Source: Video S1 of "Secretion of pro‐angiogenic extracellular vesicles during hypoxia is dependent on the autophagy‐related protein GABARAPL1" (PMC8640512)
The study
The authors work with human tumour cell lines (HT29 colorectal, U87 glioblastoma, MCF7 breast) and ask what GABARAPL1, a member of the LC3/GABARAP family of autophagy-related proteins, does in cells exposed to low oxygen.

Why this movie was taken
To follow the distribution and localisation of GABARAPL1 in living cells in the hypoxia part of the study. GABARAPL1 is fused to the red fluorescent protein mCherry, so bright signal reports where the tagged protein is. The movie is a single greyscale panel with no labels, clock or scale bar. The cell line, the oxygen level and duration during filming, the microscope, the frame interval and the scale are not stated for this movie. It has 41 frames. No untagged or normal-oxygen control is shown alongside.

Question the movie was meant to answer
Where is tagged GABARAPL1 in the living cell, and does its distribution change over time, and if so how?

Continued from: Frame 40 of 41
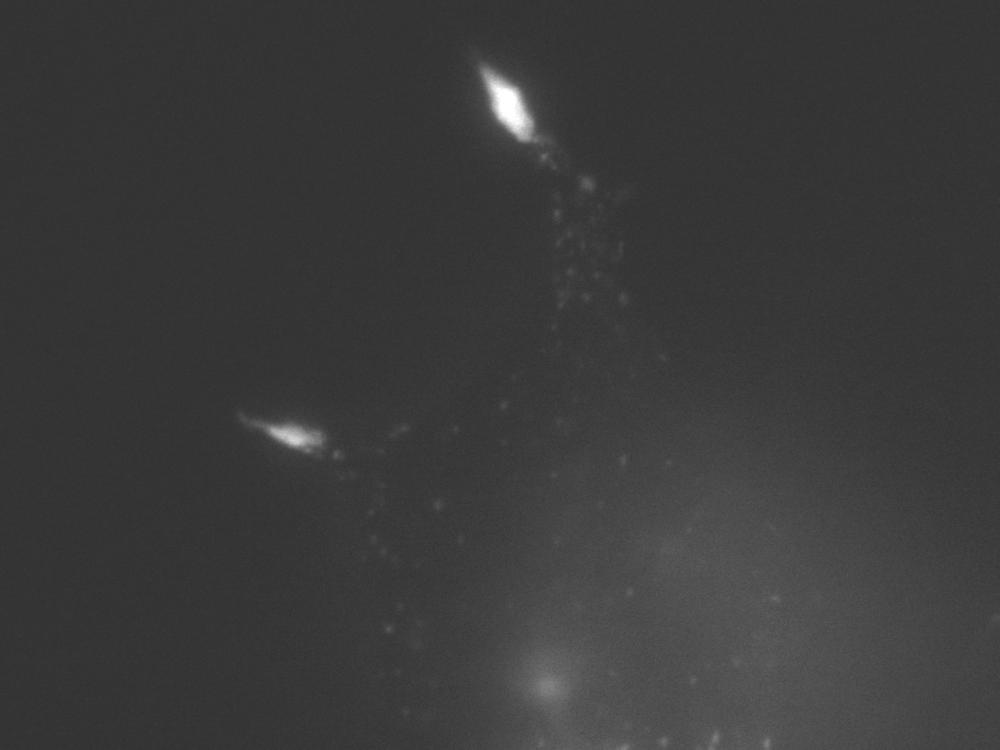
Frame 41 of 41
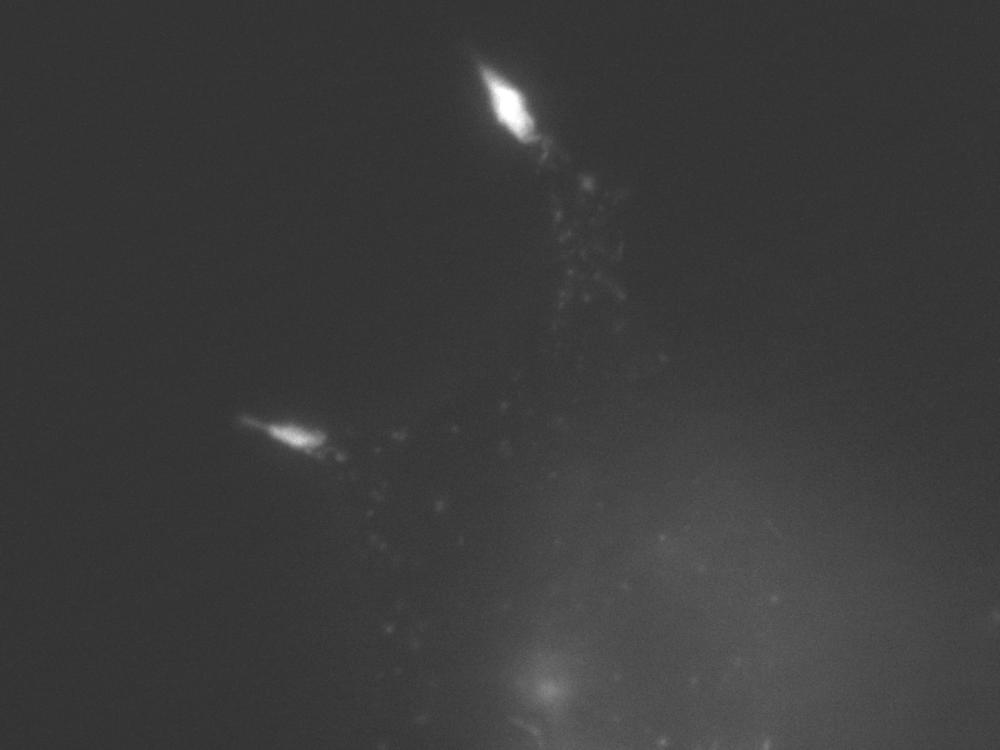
The cell leaves its tip stores of GABARAPL1 essentially unchanged in this last interval, while the vesicles behind them switch between pausing and running. The punctum between the processes that I thought was running toward the left tip is now shorter and rounder. Its trailing part has caught up while its leading end holds, so the run has probably paused. It keeps the ground it gained, which leaves the case for an outward run standing, if the earlier match is right. Other puncta nearby stay in place.

Along the edge below the brightest tip, the rounded spot is replaced by an oblique rod. Its repeated changes fit a flexible tubule or brief vesicle runs, though two vesicles in line could look the same. A curved streak also appears in the cell body, probably a vesicle or tubule moving during the exposure. The left tip's hook straightens slightly, consistent with flexing.

Over the whole movie, GABARAPL1 stays polarised at the two main tips while vesicles move intermittently in both directions. Net delivery, release from the tips and any effect of hypoxia remain untested here.

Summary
The tumour cell keeps mCherry-GABARAPL1 in large stores at two protrusion tips, with smaller vesicles scattered behind them and over the cell body. The tag probably marks GABARAPL1 attached to autophagic or endolysosomal membranes, and microtubule motors probably move these. No interval is given, so times are frame numbers.

Both stores persist from frame 1 to 41 but are reshaped. The left tip shows a fine hook (frames 9–11), fills into a blunt rod (20), then extends finely again (36–41). In the brightest process, the core slips steadily backward from about frame 11 and its neck shortens, with a transient fine point around frame 30. The third ending retracts throughout: a point at frame 1 becomes a flat band by 20, an oblique strand by 30 and a compact spot by 35–41.

Vesicles mostly pause or make short moves. One very bright body rests with a one-frame excursion at frame 10, jumps deeper at 16, rests again with another excursion at 23, then travels deeper in steps from 26 and leaves view after 35. Behind the left tip, single puncta step toward the tip (frames 15–17, probably 38–40) and probably away from it (33–35).

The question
The movie answers partly. Tagged GABARAPL1 lies mainly at two protrusion tips, with puncta along the processes and over the cell body and a broad, out-of-focus haze there (frames 1, 9, 20, 30, 41). This overall polarity does not visibly change. The distribution within it does: the tip stores change shape, the third ending draws in (1 to 41), and vesicles move intermittently, inward for the very bright body (16–35) and probably both ways for puncta behind the left tip.

The whole field dims by nearly a fifth between frames 3 and 4, probably from lower illumination. From frame 4 to 41 the left store loses about 12% of its signal and the cell-body haze about 15%, so bleaching could explain both and no clear net gain or loss shows. The brightest core is saturated and cannot be judged this way.

The movie does not establish net delivery, release from the cell, or which organelles carry the tag. Without untagged or normal-oxygen controls, it cannot tie the pattern to hypoxia or exclude an overexpression effect.

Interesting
1. The two endings with large GABARAPL1 stores persist while the weakly filled third one collapses (frames 1–41). The stores might stabilise protrusions, or stable protrusions might simply trap vesicles. Confidence is high in the difference but low in any link, from one cell. Compare protrusion lifetimes after GABARAPL1 knockdown, alongside a membrane marker.

2. The brightest core slips back toward the cell as its beaded neck shortens (frames 11, 20, 41). Retraction could be packing vesicles together, or neck vesicles could be joining the store. Confidence is moderate in the shift and low in the cause. Photoactivate or bleach the neck and follow exchange, with a cytosolic volume marker.

3. The very bright body twice steps deeper and springs back (frames 10, 23) before moving away in steps (26–35), while a diffuse bright patch in the cell body barely moves. It could be a large autolysosome or an aggregate, held by a tether or opposing motors, and the patch a juxtanuclear store. Confidence is high in the movement and low in the identities and the tether. Co-image LAMP1 and a centrosome marker, test a lipidation-deficient mutant, and inhibit dynein.

